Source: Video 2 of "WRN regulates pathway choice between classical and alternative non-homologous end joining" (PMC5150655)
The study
The authors test whether WRN, the protein missing in Werner syndrome, affects how human and mouse cells repair DNA double-strand breaks. They use repair reporters, DNA end resection assays and live imaging of repair proteins after laser damage.

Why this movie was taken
It is the no-WRN condition of a pair; the companion movie shows the same cell type expressing mCherry-WRN. The cells are AG11395 Werner syndrome patient fibroblasts, which lack WRN, transfected with YFP-MRE11 (a DNA repair protein) and a control plasmid. A laser (435 nm) makes DNA breaks at a chosen site. Panels, left to right: mCherry (orange-brown; apparently the control without WRN, though the paper does not describe this panel), YFP-MRE11 (yellow), merge. The white arrow presumably marks the laser site; the paper does not say. Spinning disk confocal; the methods give 10-20 s between images. Printed clock: about -9 s to 5 min 6 s; zero is presumably the laser hit. Scale bar 5.20 µm.

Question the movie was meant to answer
In cells without WRN, does the distribution of YFP-MRE11 change after laser damage, and if so when and where?

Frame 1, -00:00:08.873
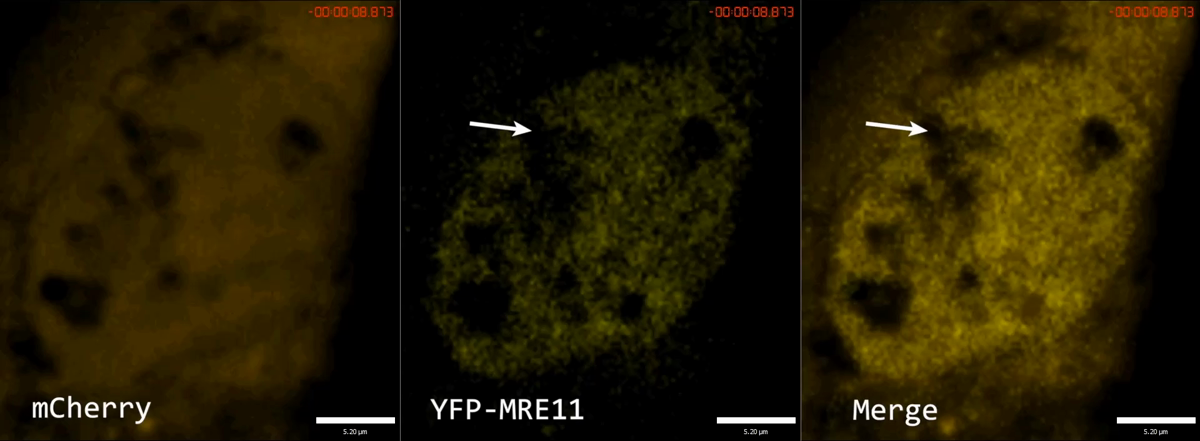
The system is the nucleus of a Werner syndrome fibroblast, which lacks the helicase and exonuclease WRN, just before a laser breaks its DNA. From other work, MRE11 acts with RAD50 and NBS1 as a complex that binds broken ends, helps activate the ATM kinase and, with CtIP, starts trimming one strand. That resection steers a break away from classical end joining and toward homologous recombination or alternative end joining. The experiment asks whether MRE11 gathers at breaks when WRN is absent.

At about 9 s before the presumed hit, the cell shows no focal MRE11 response. YFP-MRE11 is spread through the nucleoplasm in a fine grain, partly detector noise, with little in the cytoplasm, as expected for a mostly mobile, unengaged nuclear pool. mCherry fills both nucleus and cytoplasm, which fits a freely diffusing control protein. Most of the MRE11-poor areas also exclude mCherry, as deeply as gaps in the cytoplasm do, so they are probably vesicles or droplets indenting or overlying the nucleus. One, near the nuclear end far from the arrow, holds as much mCherry as the nucleoplasm and is the best candidate for a nucleolus, since small inert proteins such as GFP diffuse inside nucleoli (PMC6053083). The arrow points to an MRE11-poor region at the nuclear edge, with no accumulation there. Any recruitment should therefore appear as a local gain against this baseline.

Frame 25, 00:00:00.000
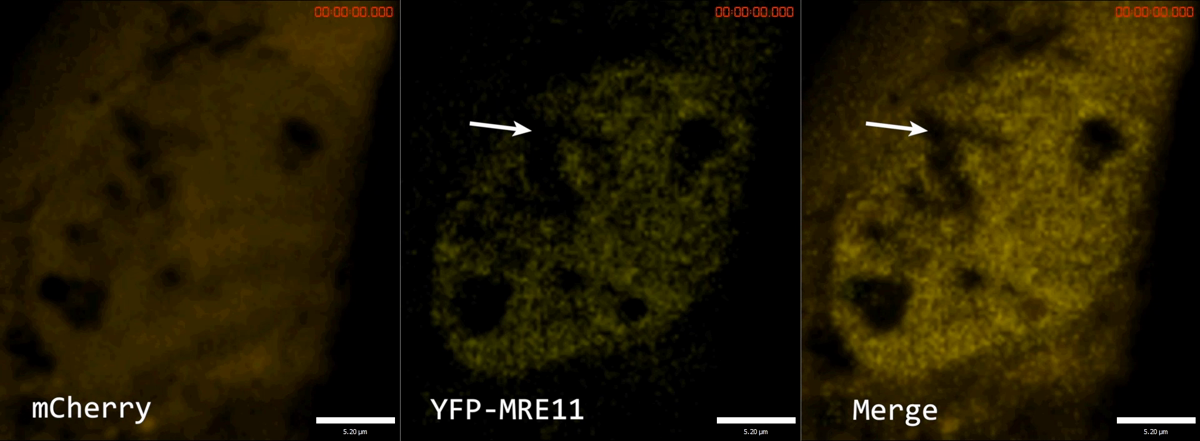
At clock zero, MRE11 is probably already beginning to gather on damaged chromatin. A faint, elongated YFP-MRE11 band has appeared just inside the MRE11-poor region at the arrow, where signal was sparse 9 s earlier. It is about 1.7 times brighter than before, while same-sized areas elsewhere in the nucleus dim slightly on average, and none gains as much. The band is still no denser than much of the nucleoplasm, so this is only the start of loading, and noise cannot be fully excluded from one exposure. mCherry does not rise there and its nearby gaps have not moved, which argues against a shifting vesicle or focus change uncovering nucleoplasm.

The clock-zero image therefore probably follows the laser hit rather than precedes it. The companion cell expressing WRN supports this, because mCherry-WRN and faint MRE11 already mark the irradiated stripe in its own clock-zero image. MRE11 complexes diffusing through the nucleoplasm could meet broken ends within seconds, so such early binding is plausible without WRN.

Elsewhere, YFP-MRE11 and mCherry are each about a tenth dimmer in the nucleus, so bleaching by the laser or imaging explains that better than MRE11 moving to breaks.

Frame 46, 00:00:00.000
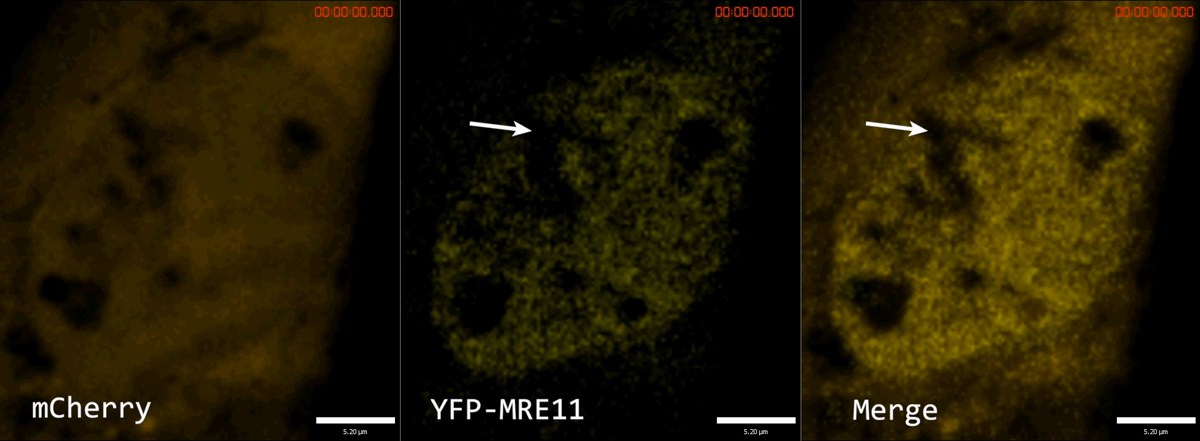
The nucleus has not visibly changed, because no biological time has passed: the clock still reads zero and the YFP-MRE11 grain repeats the same pattern, so this is the same exposure held on screen. In a live nucleus, mobile MRE11 complexes and detector noise would give a new grain with each image.

The faint MRE11 band beside the MRE11-poor region is therefore not confirmed by reappearing here, since it is not an independent measurement. Its low density also cannot be read as a slow response in cells without WRN, because only the first moments after the presumed hit have been sampled. If it is true early loading, the next image with a later clock time should show MRE11 strengthened in the same place and shape.

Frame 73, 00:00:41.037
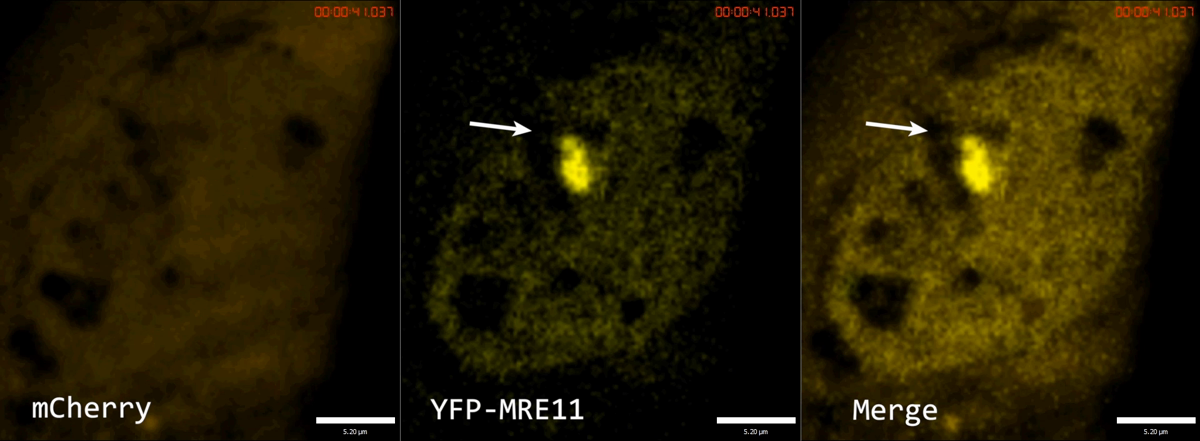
MRE11 is now being captured at the damage: the nucleus has formed a compact YFP-MRE11 patch about 2 by 3.6 µm, just inside the arrow tip. The patch is already clear at about 21 s, when it is about four times as bright as the nucleoplasm, and at 41 s it is half as bright again with nearly the same length, so more complexes are binding a fixed domain rather than spreading far. mCherry does not gather there, which argues against general protein pooling or a focus shift.

The patch lies where the faint band appeared at clock zero, beside the MRE11-poor region rather than within it. That agreement makes it likely that the band was the first recruitment. In this cell without WRN, then, MRE11 begins to find laser damage within seconds, and certainly within about 21 s.

Whether its amount is normal cannot be judged from one cell, and binding alone does not show that ends are being resected. In other cells, PARP activity aids early loading, and binding of NBS1 to MDC1 retains the complex on damage-modified chromatin (PMC8079451); either could be acting here.

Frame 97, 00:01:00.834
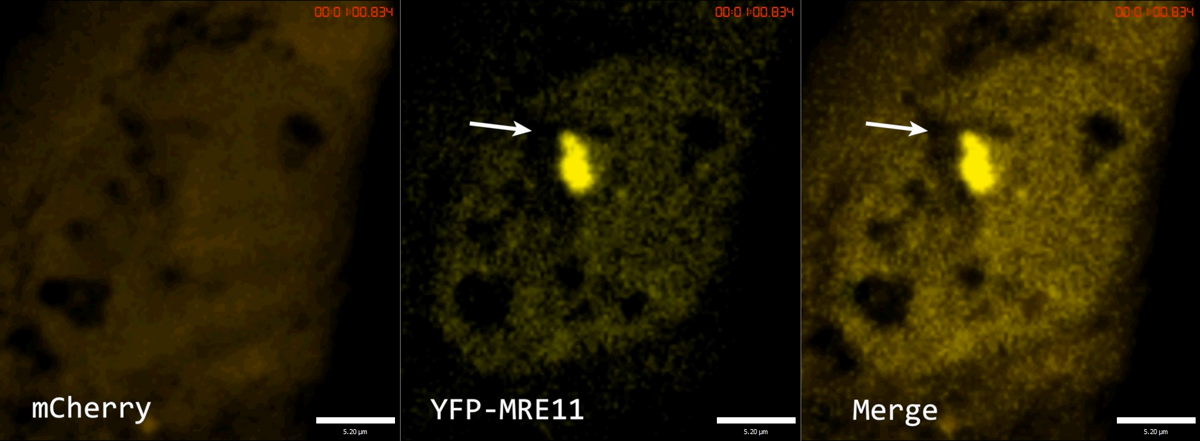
MRE11 is still accumulating at the damage one minute after the presumed hit, so loading has not finished in this cell without WRN. The YFP-MRE11 patch has brightened by about a quarter and filled in much of its dimmer upper part, and its outline has grown by a few tenths of a micrometre. Complexes are probably still being captured at remaining sites on the broken DNA and flanking chromatin within the irradiated area, faster than bound ones leave. About a third of the patch is now at the display limit, so further gains could be hidden and a plateau would be hard to recognise.

The rest of the nucleoplasm has not dimmed since 21 s, even though this is when the patch gains MRE11 fastest. Capture at the breaks has thus not visibly drawn down the mobile pool, perhaps because the nucleus above and below the imaged plane supplies it. mCherry still does not collect at the site, so an inert protein does not share the gain.

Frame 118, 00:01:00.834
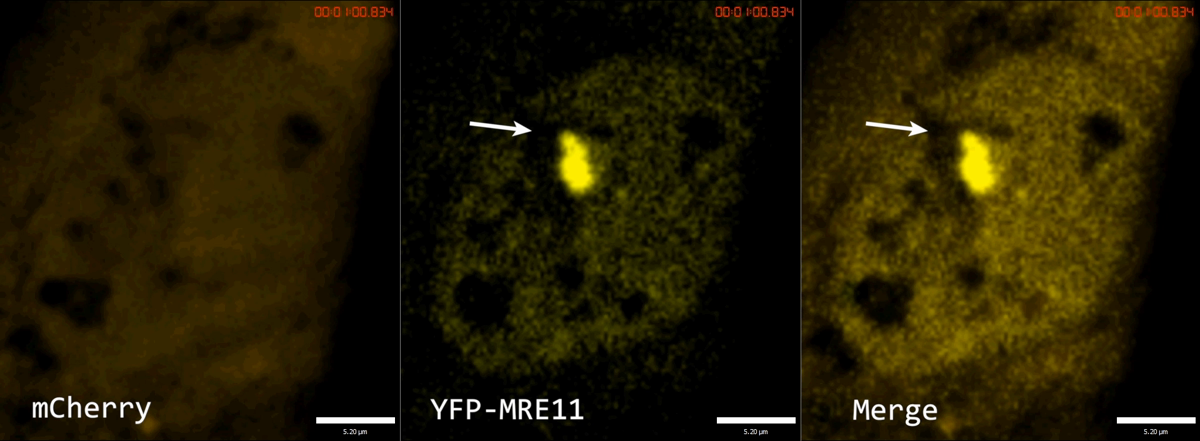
MRE11 at the damage has not visibly changed, because no biological time has passed: the clock still reads 1 min 0.8 s, and the YFP-MRE11 grain repeats across the nucleus, so this is the same exposure held on screen. The constant patch is therefore not evidence that loading has reached a plateau, that bound complexes are unusually stable, or that capture and release have come into balance in this cell without WRN.

What this single time point does show is how local the response is. MRE11 is concentrated in one patch, with no second focus of comparable strength in the nucleoplasm and none in the MRE11-poor areas, which fits capture by the irradiated chromatin rather than a nucleus-wide rearrangement. Whether MRE11 keeps loading, holds steady or starts to leave can only be judged from an image with a later clock time.

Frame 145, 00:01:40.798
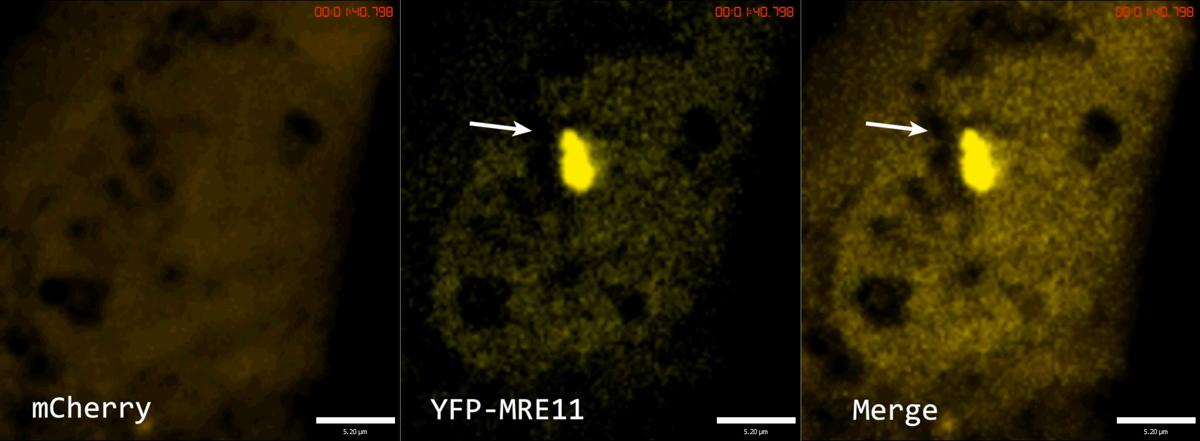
MRE11 remains concentrated on the damaged chromatin and still loads slowly, about 100 s after the presumed hit in this cell without WRN. At 1 min 21 s the YFP-MRE11 patch is fuller but uneven: a narrower upper part meets a broader, rounded lower part at a notch on the side facing the nuclear interior, with a weak MRE11 fringe beyond it. By 1 min 41 s the notch has filled and the patch looks like a smooth wedge. MRE11 may be binding unevenly within the irradiated area, or the plane of focus may cross an irregular domain at slightly different levels.

Because more than half of the patch is at the display limit, brightening alone could widen its blurred edge, so the small growth need not mean MRE11 is spreading along flanking chromatin. The apparent slowing after the first minute could likewise be hidden gain rather than saturated binding sites.

The damaged domain staying in place suggests that the broken chromatin does not disperse on this timescale. Individual MRE11 complexes may still exchange within it; photobleaching recovery would be needed to tell. mCherry still does not gather at the site.

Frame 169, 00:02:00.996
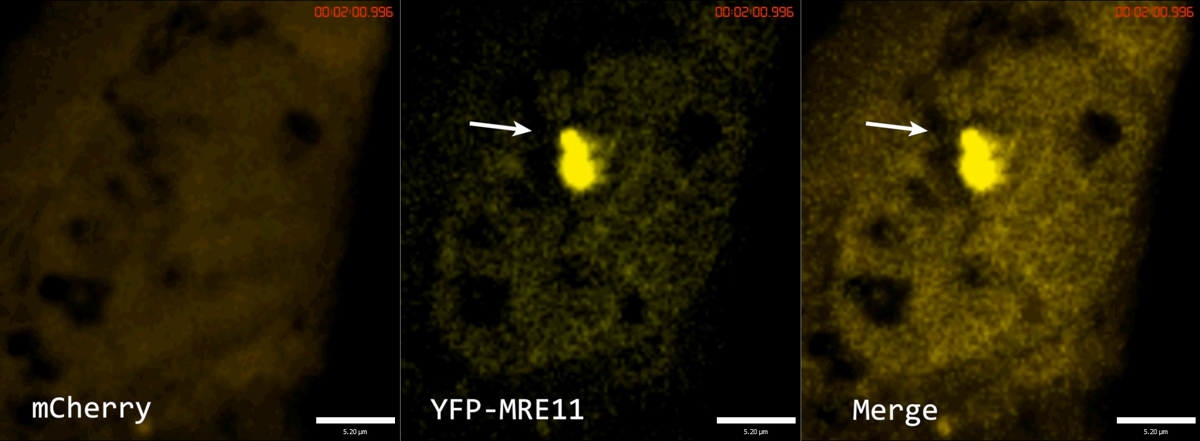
MRE11 stays bound to the damaged chromatin at about two minutes, and the bound domain has grown slightly, chiefly in width. The YFP-MRE11 patch, a smooth wedge 20 s earlier, again shows the two-lobed outline seen at 1 min 21 s, with a weak fringe reaching into the nucleoplasm on its inner side. Its visible area is about a tenth larger, and the upper lobe is no narrower than before.

The fringe could be MRE11 beginning to load onto flanking chromatin, and the two lobes could be local chromatin movement or uneven binding. A focus shift is at least as likely, because the lobes come and go between images and the gaps in mCherry and MRE11 elsewhere also change outline.

Nucleoplasmic MRE11 is now slightly dimmer for the first time since the patch formed. Because the nucleoplasm held steady while loading was fastest, bleaching or focus drift explains this better than capture. mCherry still does not gather at the site, so without WRN, MRE11 retention lasts at least two minutes, with no clear net release.

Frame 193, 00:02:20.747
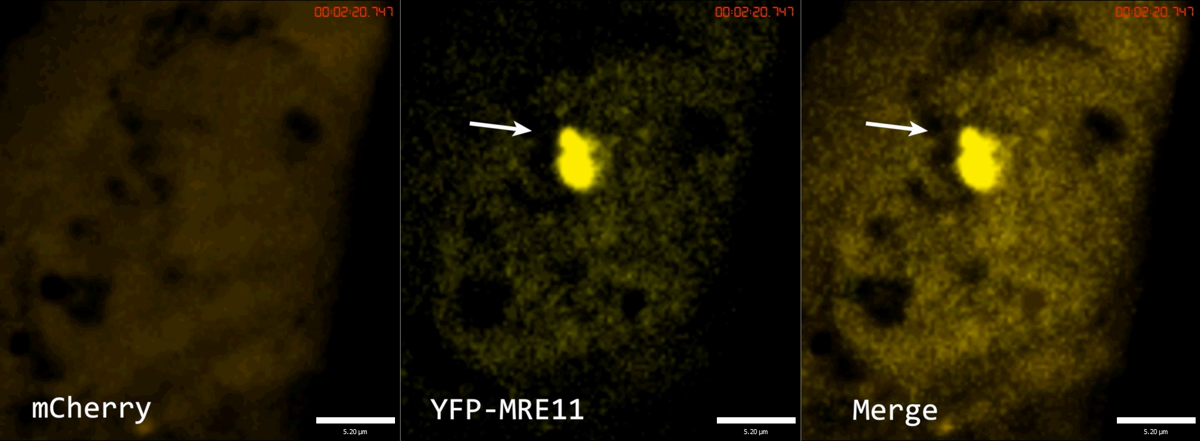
MRE11 is held on the same stretch of damaged chromatin at about 2 min 21 s, with no sign of net release in this cell without WRN. The two-lobed YFP-MRE11 patch recurs in an independent image, so that shape is not a one-image noise effect, though a lasting focus shift could still explain it. On the side facing the nuclear interior, the patch is slightly fuller and the notch between lobes is shallower, while the weak fringe now hugs its edge more closely. That gives little support to my suggestion of MRE11 loading progressively onto flanking chromatin; modest further capture close to the breaks is possible, but the display limit hides its size.

Nucleoplasmic MRE11 has hardly changed over these 20 s, falling by no more than mCherry does, so there is no sign that the patch is drawing down the mobile pool. mCherry-poor structures have softened outlines, so some focus drift probably contributes to the changes at the edge. mCherry still does not gather at the site.

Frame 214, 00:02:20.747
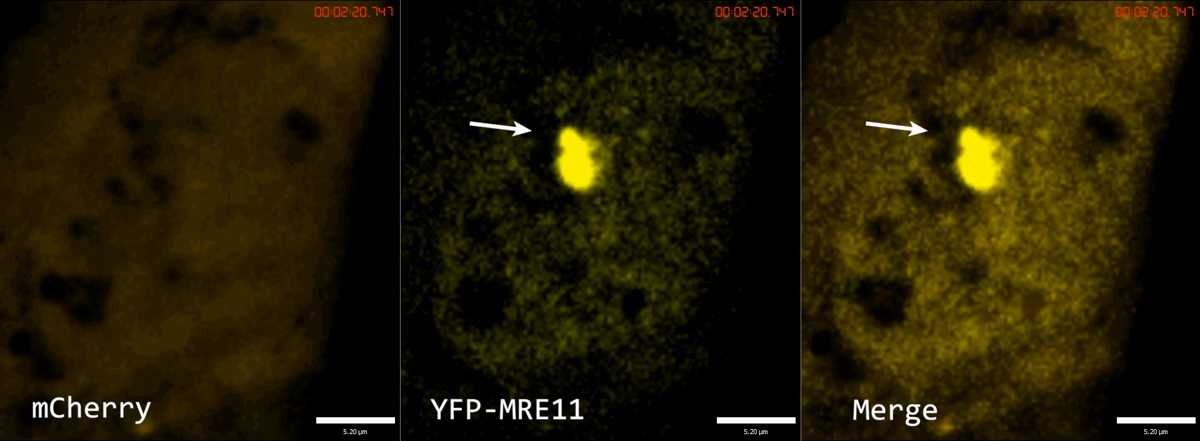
MRE11 at the damage has not visibly changed, because no biological time has passed: the clock still reads 2 min 20.7 s and the YFP-MRE11 grain repeats, so this is the same exposure held on screen. It adds no evidence that MRE11 is stably retained, or that its binding and release have balanced, in this cell without WRN.

The held image does show that the bound domain is asymmetric. MRE11 ends sharply where the patch meets the region poor in both MRE11 and mCherry, while the weak fringe lies only on the side facing the nuclear interior. MRE11 may be confined to where there is chromatin to bind, so any spread would go inward; but the fringe could equally be blur seen against brighter nucleoplasm. Only an image with a later clock time can show whether that inner edge advances or MRE11 begins to leave.

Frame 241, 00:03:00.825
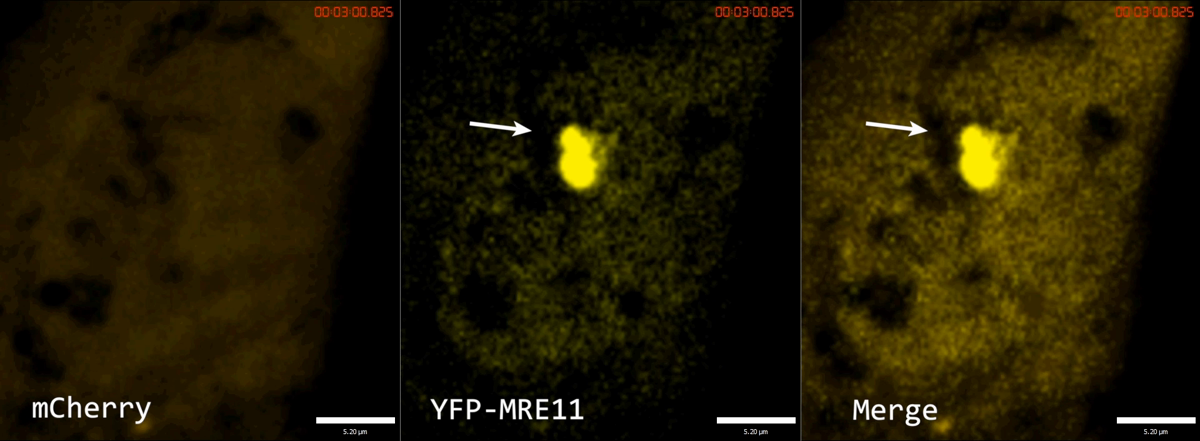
MRE11 is still held on the same damaged chromatin three minutes after the presumed hit, and this cell without WRN shows no clear net release. The two-lobed YFP-MRE11 patch recurs at 2 min 41 s and 3 min 1 s with nearly the same size and position, so loading and loss may be close to balanced, although saturation of the display could hide change in either direction. The lasting lobes suggest two neighbouring domains of bound chromatin, but do not show that they are separate clusters of breaks.

The weak fringe facing the nuclear interior again reaches outward, now as a small spur beside the upper lobe. Because it reached out at two minutes, then drew in, and now returns, it fits MRE11 exchanging on nearby chromatin, or focus changes and noise, better than a steadily advancing front.

Nucleoplasmic MRE11 is dimmer and patchier, with bleaching, focus drift and depletion by capture still not separable. mCherry still does not gather at the site.

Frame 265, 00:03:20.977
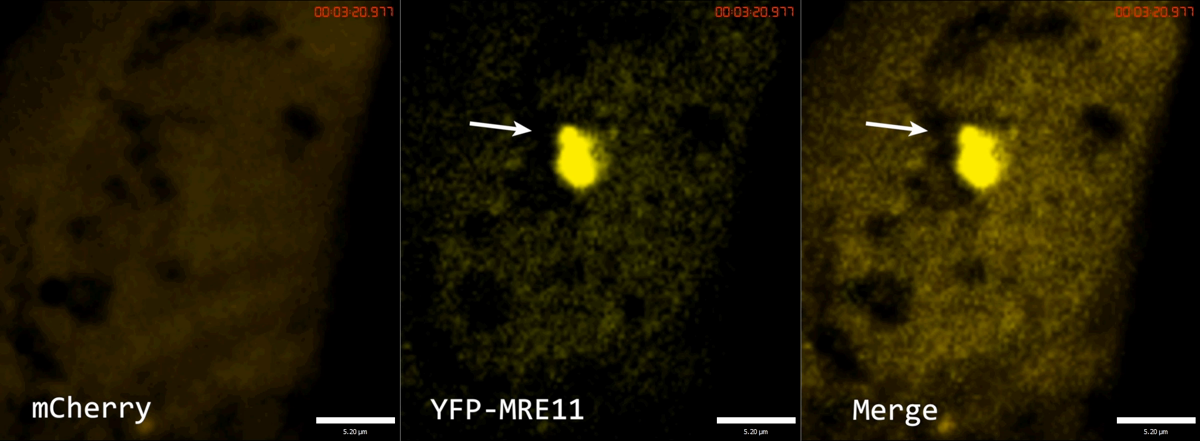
MRE11 remains captured on the same damaged chromatin at about 3 min 21 s, and this cell without WRN still shows no clear net release. The YFP-MRE11 patch has kept its place and its area, but the lower lobe is fuller toward the nuclear interior by a few tenths of a micrometre. This weakens my suggestion of two neighbouring bound domains: the lobes may be one irregular domain seen at slightly different focus.

The inner spur has broken up, leaving mainly a weak fringe against the lower lobe, so MRE11 was not advancing steadily along flanking chromatin there. Brief binding and release is possible, but focus drift or noise is at least as likely, because the gaps in mCherry and MRE11 elsewhere also change outline. Nucleoplasmic MRE11 is a little dimmer and its MRE11-poor areas less distinct, consistent with bleaching or drift more than depletion by capture, since the patch is no longer visibly growing. mCherry still does not gather at the site.

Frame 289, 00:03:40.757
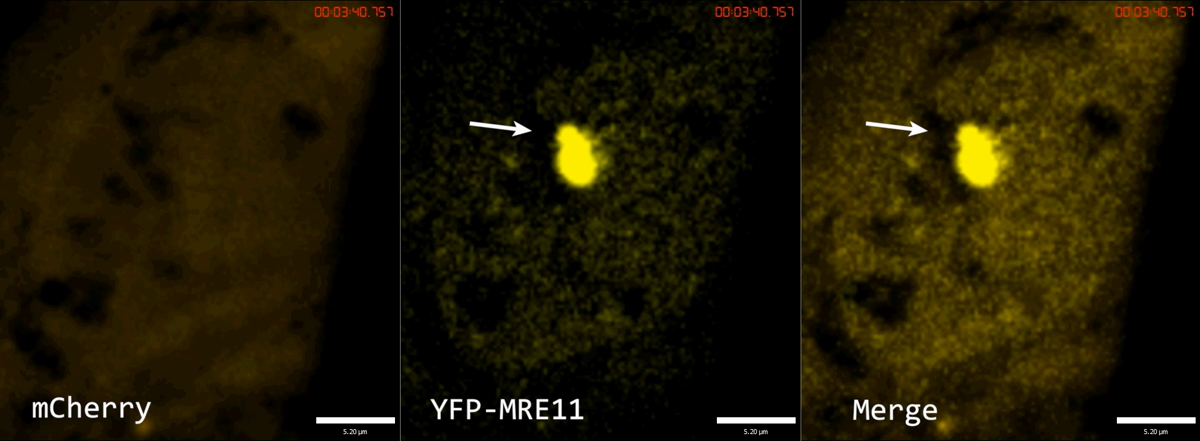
MRE11 is still retained on the same damaged chromatin at about 3 min 41 s, and this cell without WRN shows no clear net release. The YFP-MRE11 patch keeps its place and its area, and its lower lobe is as broad as before, so there is no sign of MRE11 leaving. The weak fringe toward the nuclear interior persists without advancing, which again gives no support for steady spreading along flanking chromatin.

Nucleoplasmic MRE11 is dimmer and more broken up, while the patch outline has not shrunk. Bound MRE11 should bleach too, so continued capture or exchange with the mobile pool may be replenishing it. A patch far above the display limit could also bleach without looking smaller, so this remains a guess. mCherry still does not gather at the site, and its dark structures again shift in outline, consistent with some focus drift or movement within the cell.

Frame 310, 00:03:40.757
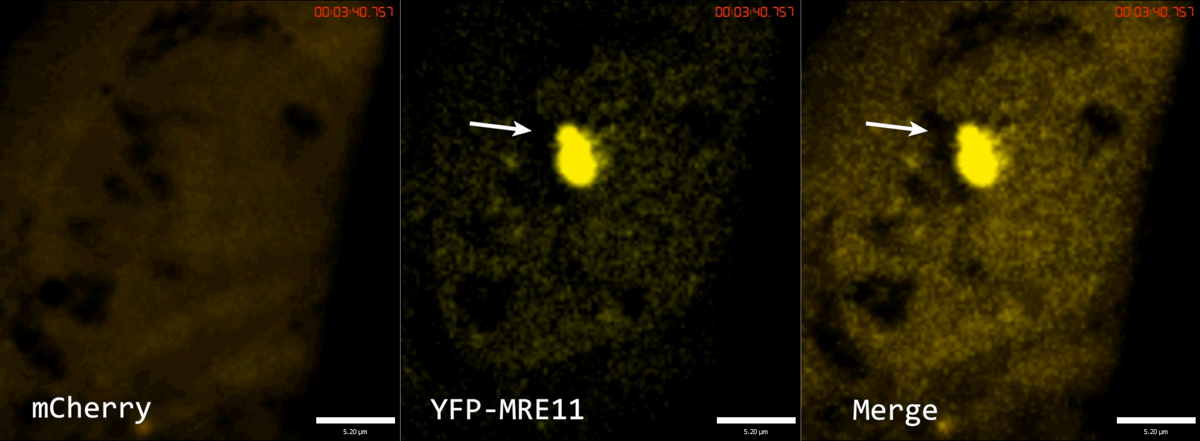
MRE11 at the damage has not visibly changed, because no biological time has passed: the clock still reads 3 min 40.8 s and the YFP-MRE11 grain repeats across the nucleus, so this is the same exposure held on screen. The unchanged patch therefore adds nothing on whether MRE11 is stably retained, exchanging or starting to leave in this cell without WRN.

The held image does show that mCherry is neither enriched nor clearly depleted where MRE11 is concentrated; its nearest gaps lie beside the patch, toward the arrow. The damaged chromatin thus probably stays open to an inert, diffusing protein, and MRE11 builds up there by binding rather than by physical trapping. This is a guess, since mCherry above or below the nucleus could mask a small deficit. Release or further loading can only be judged at a later clock time.

